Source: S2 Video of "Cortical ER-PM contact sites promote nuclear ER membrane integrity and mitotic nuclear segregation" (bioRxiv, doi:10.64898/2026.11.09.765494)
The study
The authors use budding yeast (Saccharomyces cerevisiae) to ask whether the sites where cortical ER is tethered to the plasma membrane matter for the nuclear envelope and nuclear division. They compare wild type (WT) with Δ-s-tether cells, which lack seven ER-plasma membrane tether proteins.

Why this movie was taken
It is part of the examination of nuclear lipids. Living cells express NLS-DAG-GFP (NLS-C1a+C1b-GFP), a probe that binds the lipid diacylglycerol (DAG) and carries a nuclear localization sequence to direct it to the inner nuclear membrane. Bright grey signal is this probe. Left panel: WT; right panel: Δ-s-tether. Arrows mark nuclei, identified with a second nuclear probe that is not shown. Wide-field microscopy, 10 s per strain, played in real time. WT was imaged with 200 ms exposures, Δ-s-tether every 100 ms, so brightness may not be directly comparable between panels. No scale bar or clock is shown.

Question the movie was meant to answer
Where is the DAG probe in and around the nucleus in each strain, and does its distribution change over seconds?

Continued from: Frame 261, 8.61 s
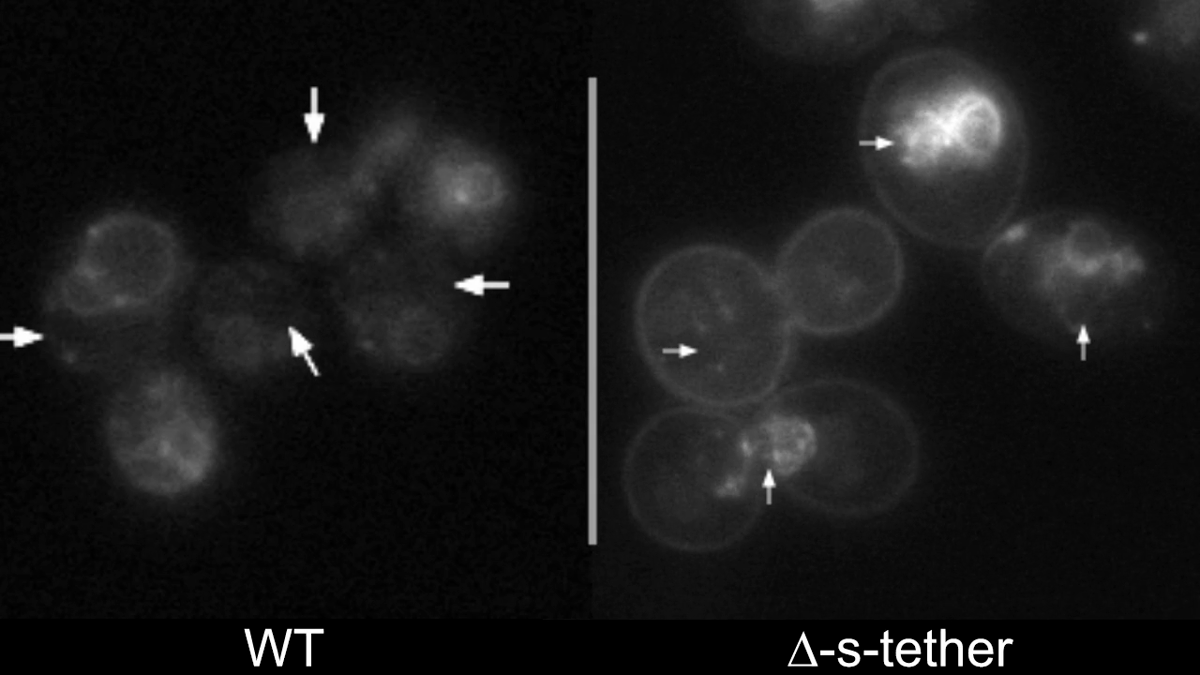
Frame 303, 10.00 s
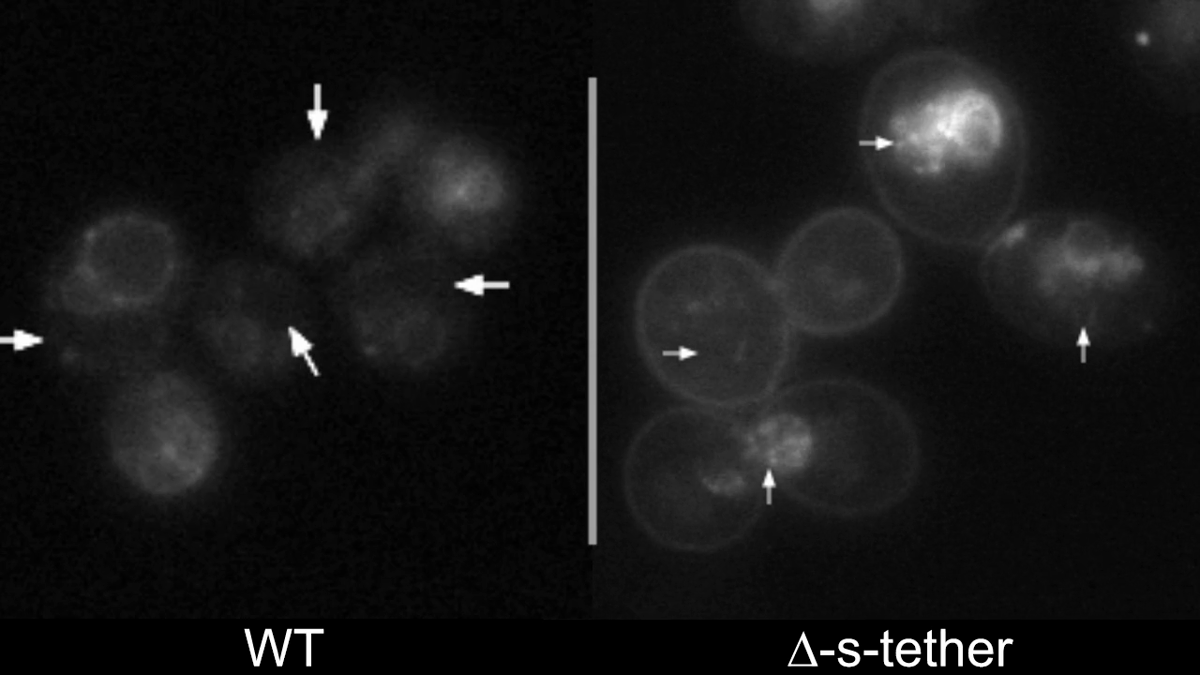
In Δ-s-tether cells, the DAG-probe puncta end the ten seconds still moving within the territories where they began. The junction structure has lost its hollow outline and is again a rounded group of granules. Over the whole movie its granules filled a disc about two-fifths of a cell wide, the size expected of a nucleus, while those in the adjoining cell kept to a ring around a dark core. The bright punctum between them was strong from about 9.0 s until about 9.87 s, then gone by 9.90 s, perhaps by moving out of focus or into the main group. Near the sparse nucleus, a dot at 9.90 s becomes a short streak by 10.00 s; fast motion during an exposure could explain this as well as a tubule turning. In the brightest cell, separate puncta are again visible beside the ringed compartment.

Both strains have bleached, to about 15 to 29% of starting signal in WT and 39 to 59% in the mutant. In WT, the leftmost ring persists while the lowest cell's folds blur, and the arrowed nuclei show no crowd of moving puncta. The strains therefore differ in where the probe gathers and how fast it rearranges at the nucleus. Confinement to nucleus-sized areas fits bodies inside the nucleus, but bodies moving over its surface could look similar in wide field.

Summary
Diacylglycerol (DAG) is a lipid intermediate that, from other work, is made at the nuclear envelope and ER, then used for storage fat or phospholipid. In wild type, a probe of this design marks the inner nuclear membrane, and binds the vacuole if import fails [PMC6371920].

At 0.00 s, WT cells carry it on bright rings, probably vacuoles, on fainter rims at arrowed nuclei, and in a few dots. Δ-s-tether cells carry it on a thin cell outline and in many puncta at arrowed nuclei; two also have rings. Structures in both strains shift by 0.10 s, too fast for lipid synthesis or turnover to be a likely cause.

The mutant puncta keep reshuffling inside rounded, nucleus-sized areas. At the cell junction they cover about half the area at once and nearly all of it within a second, so they probably move within a boundary or over a rounded surface. The rings and the rightmost cell's irregular cluster hardly change. From about 4.2 s material also occupies the gap between the two junction groups. Both strains fade, probably by photobleaching, to about 15–29% in WT and 39–59% in the mutant.

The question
In WT, the probe marks mainly continuous internal membranes. Rims at arrowed nuclei are visible in the first second and mostly lost by 3.64 s, probably to bleaching or defocus. In Δ-s-tether, it forms puncta at all four arrowed nuclei, with the sparse and rightmost groups varying in visibility.

Distribution does change over seconds. Mutant puncta largely change their pattern within 100–200 ms without leaving their territories, while WT rings and rims shift slightly and keep their form. Averaging mutant images over 200 ms does not remove the puncta or their motion, so exposure alone does not explain the difference, though WT bleaching and focus may hide weak puncta. The territories' size, and the authors' supplementary legend describing motile intranuclear particles, favour a place inside the nucleus; wide-field images without the second marker cannot exclude its surface. Few cells are shown.

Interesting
First, the probe outlines most Δ-s-tether cells from 0.00 to 10.00 s, but no comparable outline appears in WT. The mutant's DAG to phosphatidic acid ratio is two-fold higher [PMC5983861], so plasma membrane DAG may be more accessible, or less probe may enter the nucleus. I am confident of the outline, not its cause. A plasma membrane marker, a non-DAG-binding C1 mutant and matched expression and exposure would test this.

Second, the two groups at the cell junction meet in a gap where a streak forms from about 4.2 s and a punctum lingers (5.23–6.6 s, and in most exposures from 7.5 to 9.8 s). This may be a nucleus stretched through the bud neck; neighbouring nuclei in separate cells are an alternative. A nuclear pore marker, a septin marker and confocal stacks would decide.

Third, the puncta could be nuclear lipid droplets, membrane tubules or probe aggregates. The NLS-DAG probe coats nuclear lipid droplets when CDP-DAG synthesis is blocked [PMC6371920], which makes droplets plausible. Confinement and motion are clear, identity is not. BODIPY, Erg6 and nuclear pore markers, particle tracking, electron microscopy and changed Pah1 or Dgk1 activity could separate these.

